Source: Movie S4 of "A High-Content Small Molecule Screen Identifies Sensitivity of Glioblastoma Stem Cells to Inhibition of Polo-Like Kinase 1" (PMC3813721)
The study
The authors grow human glioblastoma-derived neural stem (GNS) cells and genetically normal human foetal neural stem (NS) cells as adherent monolayers, film them live, and compare how they respond to a library of 160 small molecule kinase inhibitors.

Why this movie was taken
It belongs to a set of four (Movies S2 to S5) showing NS cells (CB660) and GNS cells (G7) with either DMSO, the solvent control, or J101, a kinase inhibitor from the library. G7 is a line from a patient's tumour. Movies S4 and S5 share one caption, "DMSO and J101, respectively", so this file should be G7 in DMSO; no label in the frames confirms it. Single panel, label-free phase contrast, no fluorescent marker. The live-cell imaging system was an Incucyte. In the screen, images were taken hourly for 3 to 6 days; the interval and length of this movie are not stated. No clock or scale bar is visible in the frames supplied.

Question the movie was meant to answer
How do G7 cells look, move, divide and change in number over the recording, for comparison with the matching movies?

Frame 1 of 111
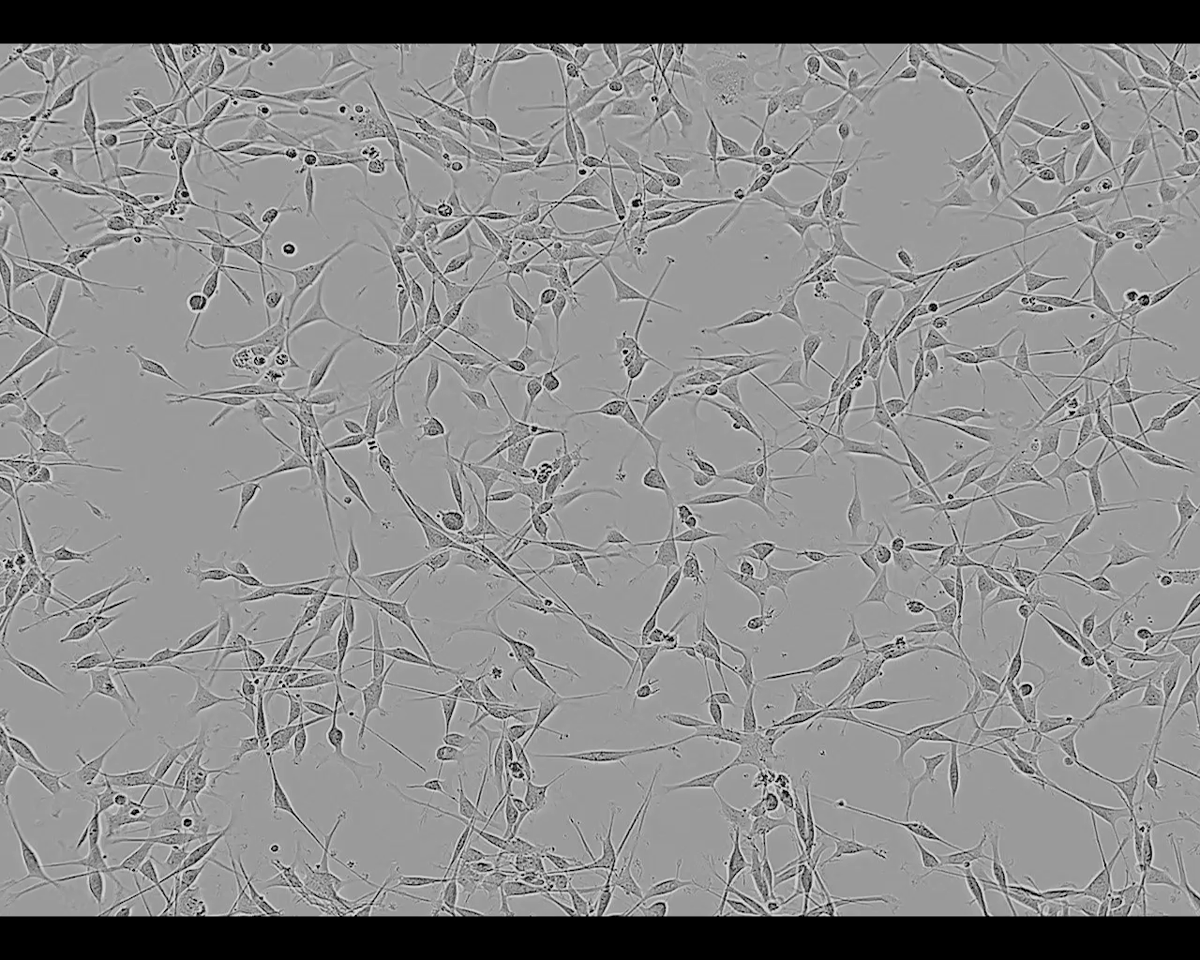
These are probably G7 cells, stem-like cells from a patient's glioblastoma, growing attached as a monolayer in the solvent DMSO, though only the caption order identifies the file. In other work, GNS cells in serum-free medium with EGF and FGF-2 on laminin propagate continuously and express neural stem markers such as SOX2 and nestin (PMC3556652). Growth factor receptors drive kinase cascades for cycling and survival, while integrins, actin and microtubules support adhesion, process extension and migration. J101 would perturb some part of this kinase network; this movie should show how the cells behave without it.

At the start the population is well attached and subconfluent. Most cells are bipolar spindles or have several processes, a shape typical of migratory neural progenitors, and they align and overlap along one another in loose strands. Cell-free gaps remain, leaving room to move and multiply. One cell near the top centre differs: it is very broad, thin and granular, so strongly spread. Scattered rounded cells could be entering mitosis, loosely attached or dying, which a single frame cannot separate. A tiny pair of parallel dark bars left of centre is far smaller than chromosome sets would be and lies between cells, so it is probably debris, not anaphase. Clusters of dark, granular bodies are more likely dead cells or debris, suggesting some background death. Motility, division rate and net growth cannot be judged yet.

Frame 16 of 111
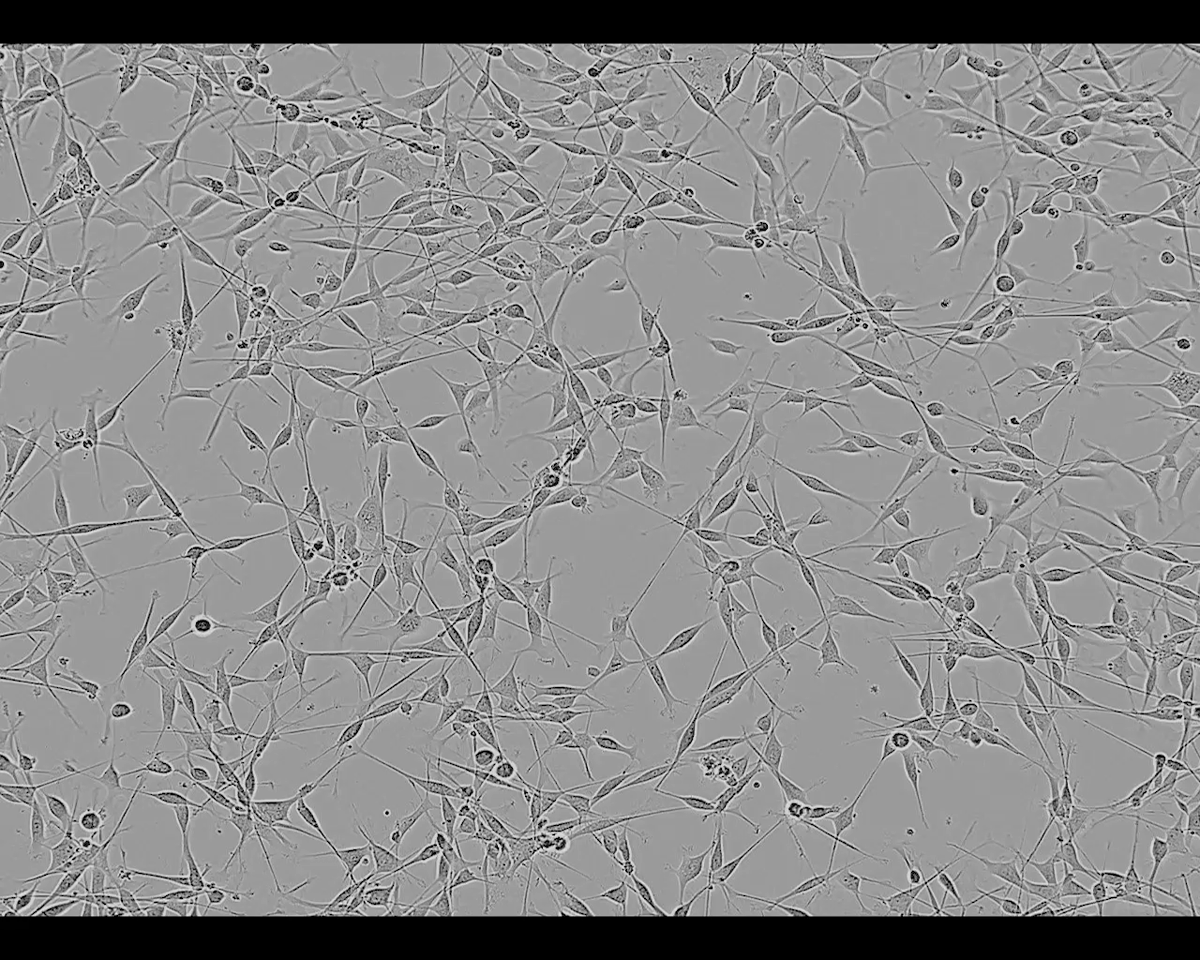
The cells are highly motile: they have rebuilt the monolayer's layout while staying attached and elongated. The large open area beside the looser strands is now crossed by spindle cells and their processes, while a new clearing has opened among formerly occupied strands. Gaps therefore open as well as close, so cells are moving as well as filling space. Leading processes probably extend by actin assembly and new integrin adhesions, then microtubules and myosin help bring the cell body forward. Cells move too far between frames to trace individual paths or measure speed.

Rounded, bright-rimmed cells appear at different sites through the interval, some as close pairs, as expected if cells briefly round up, divide and re-spread; no division can be followed from start to finish. The population looks somewhat denser, though migration across the field edges could contribute. One granular cluster stays nearly in place as its neighbours change, strengthening the reading of dead remains. Death remains scattered, with no general loss of adhesion.

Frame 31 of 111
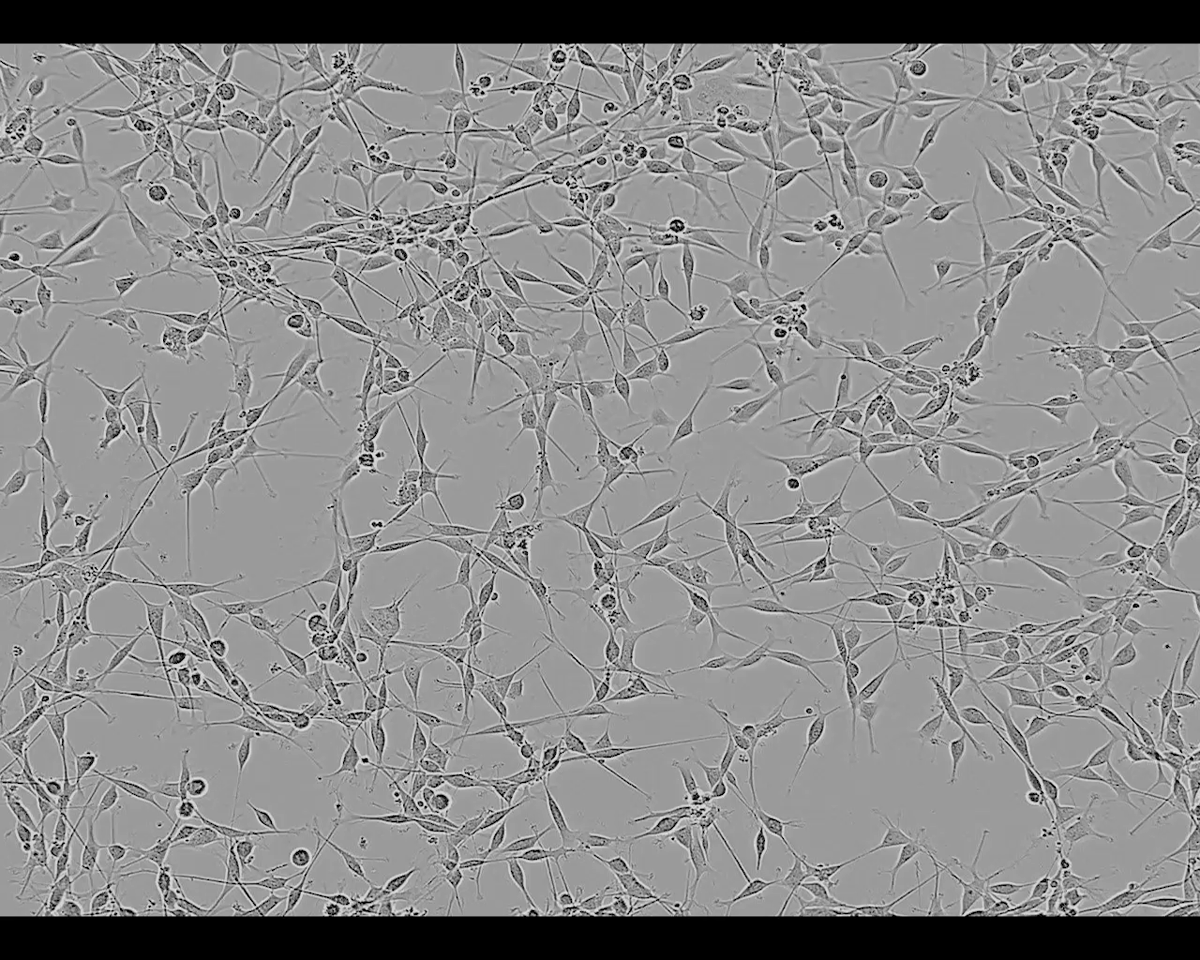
The cells are gathering into denser strands and small knots without losing their motility, and they are becoming more numerous. Near the upper left, spindle cells now lie side by side in a long bundle, and toward the upper right others form a head-to-tail chain, while neighbouring patches have thinned into clearings. The arrangement keeps changing throughout the interval and no common direction emerges, which fits individual migration better than a collective front. Cells probably use one another's processes as tracks, with cell-cell adhesion and actomyosin tension tightening the strands.

Rounded cells and pairs keep appearing at new places amid spread neighbours, consistent with continuing mitosis, though loosening or dying cells can look similar. Visible cell bodies rise by about 15 to 25 per cent over the interval, so division probably outpaces death, although cells also cross the field edges. In the clearing at upper left one broad, granular cell stays almost in place from frame 19 to 29, fringed by fine spikes, until spindle neighbours reach it by frame 31; it is attached but hardly migrating, perhaps stressed or abnormally large. Granular clusters seem somewhat more common, often where several cells converge, so background death probably continues; cells may also be sweeping remains together. Most cells stay spread with long processes, so the culture shows no general collapse.

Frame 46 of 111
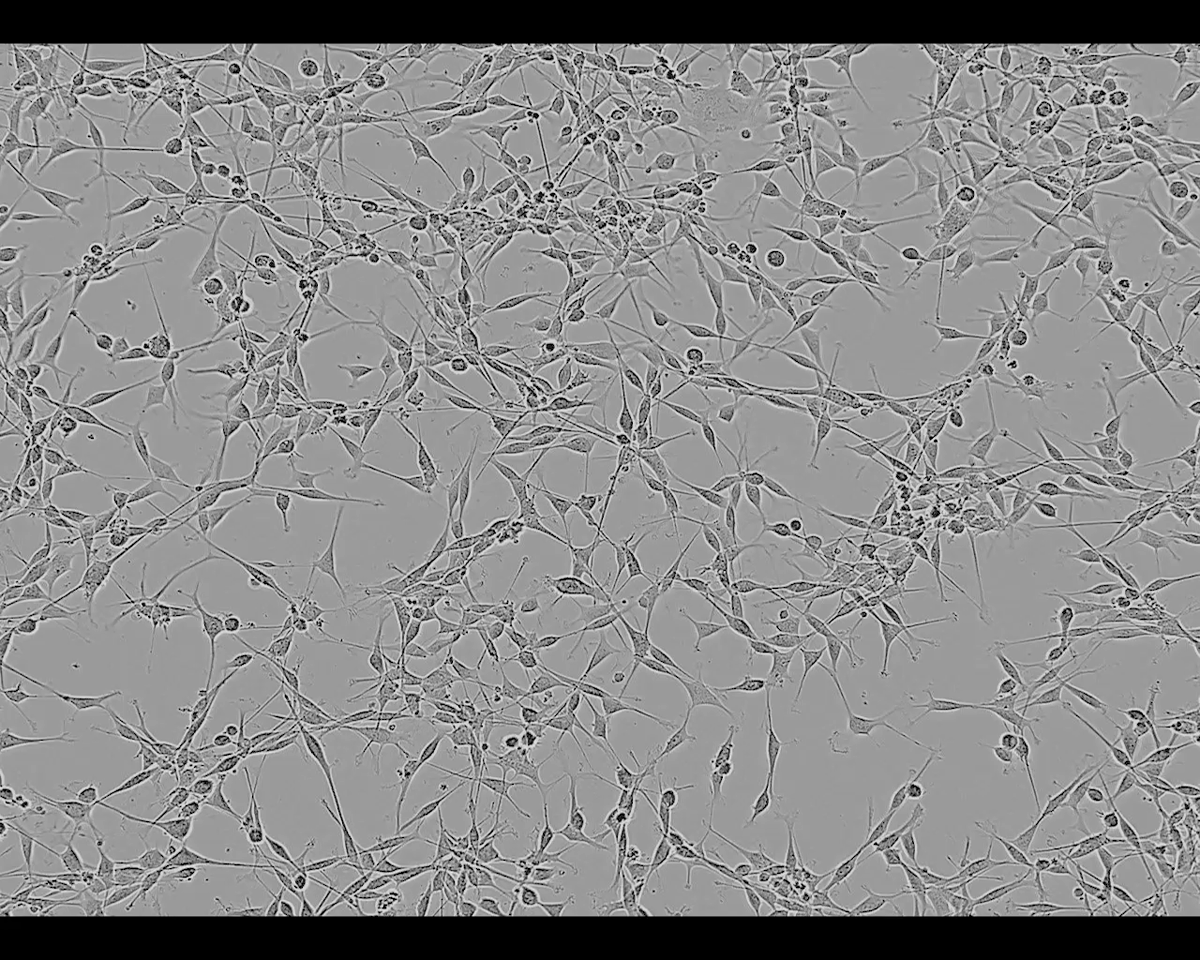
The cells keep exchanging neighbours and now form more of a mesh, with strands meeting at crowded nodes around persistent clearings. The clearing left of centre stays open through most of the interval while its border of spindle cells is repeatedly rebuilt. By the end a lone cell with a long process stands inside it and others reach in from the edges. Open substrate is therefore accessible, but cells probably favour travelling along one another, where adhesion and traction through shared processes keep strands together.

Below and to the right of that clearing, cells have become more crowded, many with several short processes, perhaps because crowding gives them no single direction. A compact knot has also grown on the right, mixing live cells with granular bodies, so convergence there probably gathers remains too. Rounded cells and pairs still come and go among spread neighbours, consistent with division. Overall density looks slightly higher, but local crowding and traffic across the field edges prevent a firm claim of net growth.

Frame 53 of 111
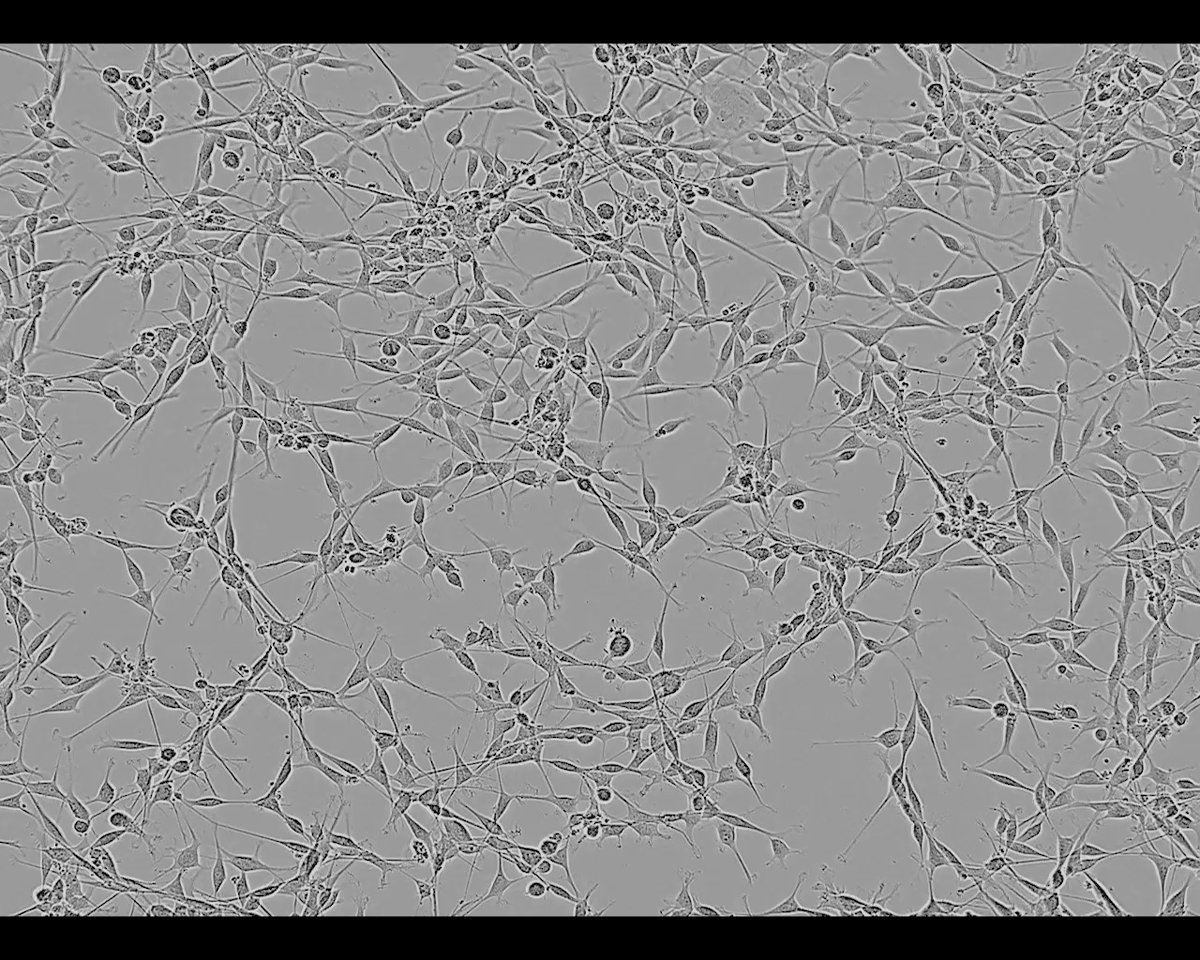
The cells dismantle and rebuild their mesh within a few frames, so crowding is temporary rather than a step toward a fixed aggregate. The crowded patch below and to the right of the left-hand clearing thins early, and a broad gap has opened there by the end. A strand with a small knot now crosses the old clearing, so that "persistent" gap was only slower to fill. Probably cells continually make and release adhesions to substrate and neighbours, while actomyosin tension pulls connected cells into strands that break and re-form.

The knot on the right stays nearly in place as its surrounding cells change, and other knots of granular bodies and live cells appear where strands meet. Dead remains probably collect there, though some rounded cells may be alive. One large round cell beside the new gap carries small granules at its edge; it could be blebbing and dying, or mitotic with debris attached. Rounded pairs still suggest division, but overall density shows no clear rise.

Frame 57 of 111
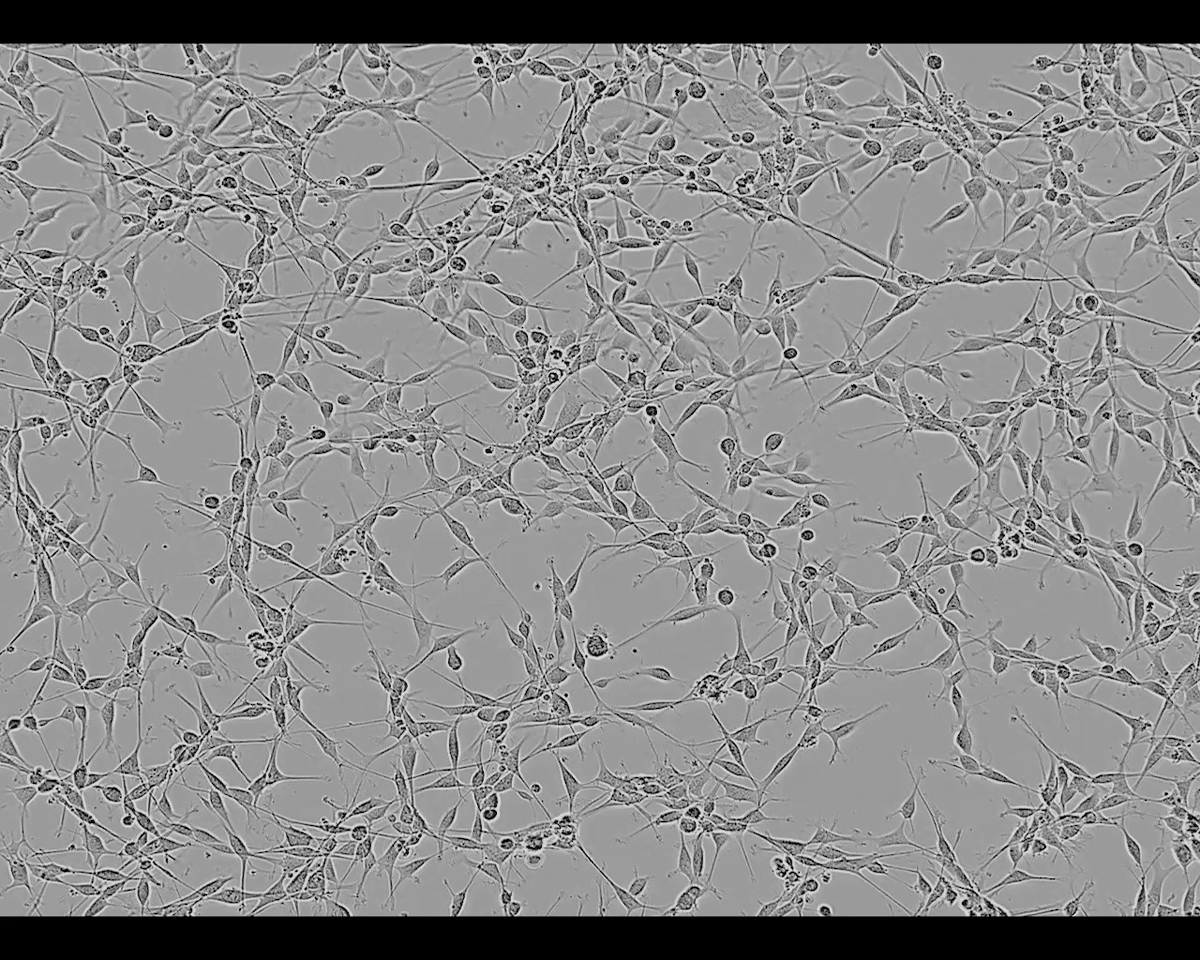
The cells are pulling their mesh tighter around some nodes while respreading elsewhere. Near the top centre, a loose collection of cells and granular remains condenses into a compact node with long, straight cell bundles radiating from it. Straightening like this suggests traction: probably actomyosin contracts in cells anchored to the substrate and to one another, drawing the node together. The right-hand knot, nearly stationary before, now shifts toward the lower right, so neighbouring cells probably drag remains with them. Meanwhile, cells move into the gap right of centre, while others thin out to leave a clearing left of centre, keeping coverage patchy.

The large round cell with granules at its edge stays round and nearly in place, without visibly dividing, and is more than one and a half times as wide as ordinary rounded cells. The interval holds only three recorded images, each shown for two or three frames, so a normal mitosis is not excluded, but its size makes an enlarged, stressed or stalled cell plausible. Many other rounded cells change position or disappear between images, as expected for brief mitotic rounding, but no completed division is traceable. More cell bodies are visible than at the start, although crowding makes further growth hard to judge.

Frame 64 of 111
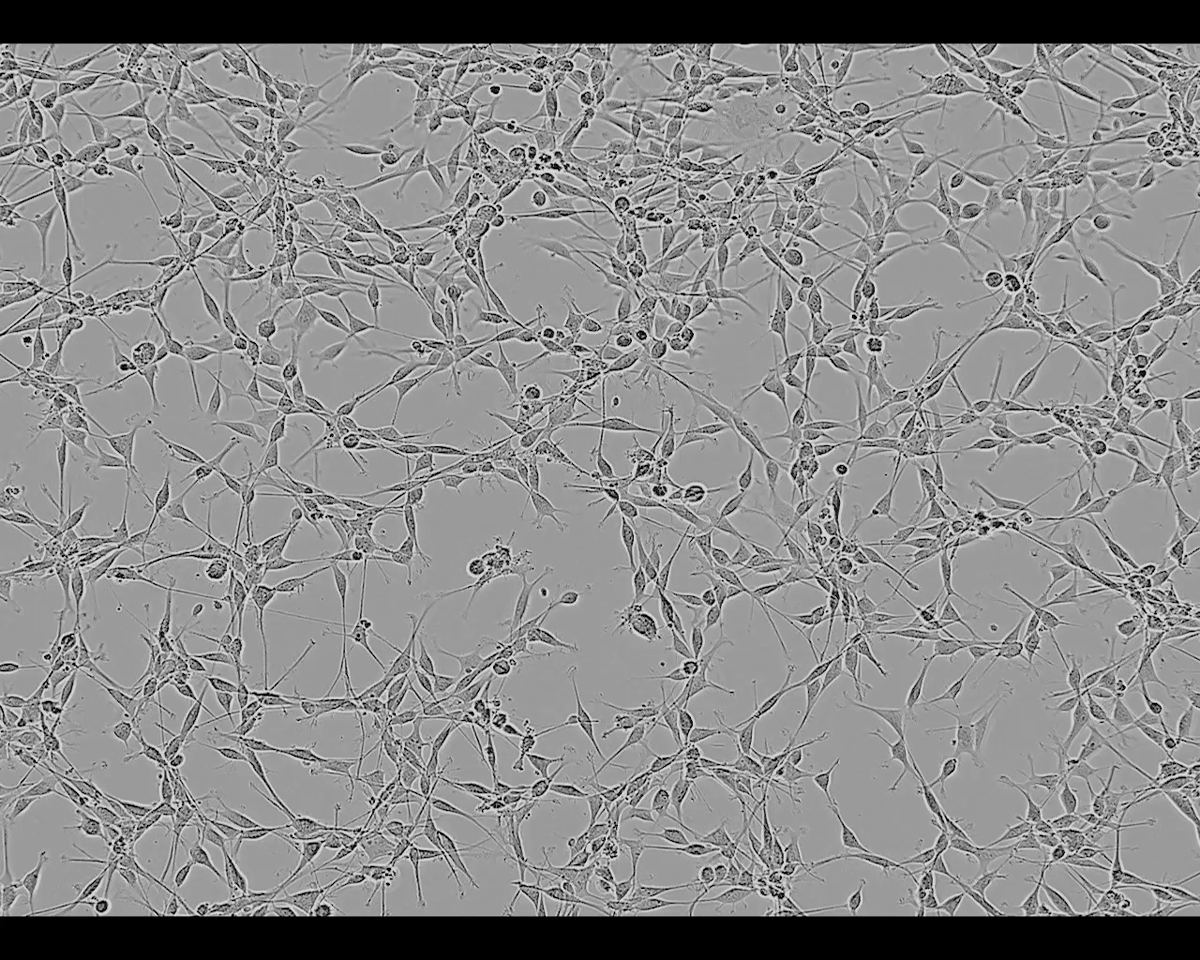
The large round cell beside the central gap is partly reattaching. It is round with a knobbly edge, becomes smoother and oval, then loses much of its bright rim, shifts toward the neighbouring strand and bears short, fine processes. If this is the same cell throughout, it is probably rebuilding some adhesions and flattening a little, which makes it alive rather than fragmenting. I see no two daughters, so an abandoned mitosis is possible, as is a non-mitotic cell that had temporarily loosened.

Another rounded cell, just above the clearing, now carries a dark bar across its middle resembling a metaphase plate, better evidence of division than roundness alone.

Meanwhile the mesh rewires: the long, straight bundle to the right of the top-centre node is gone, perhaps because tension was released. A spread cell enters the clearing with a dark rounded body on it; granular bodies then lie there, from either fragmentation or carried remains. Cell density does not visibly change over this interval.

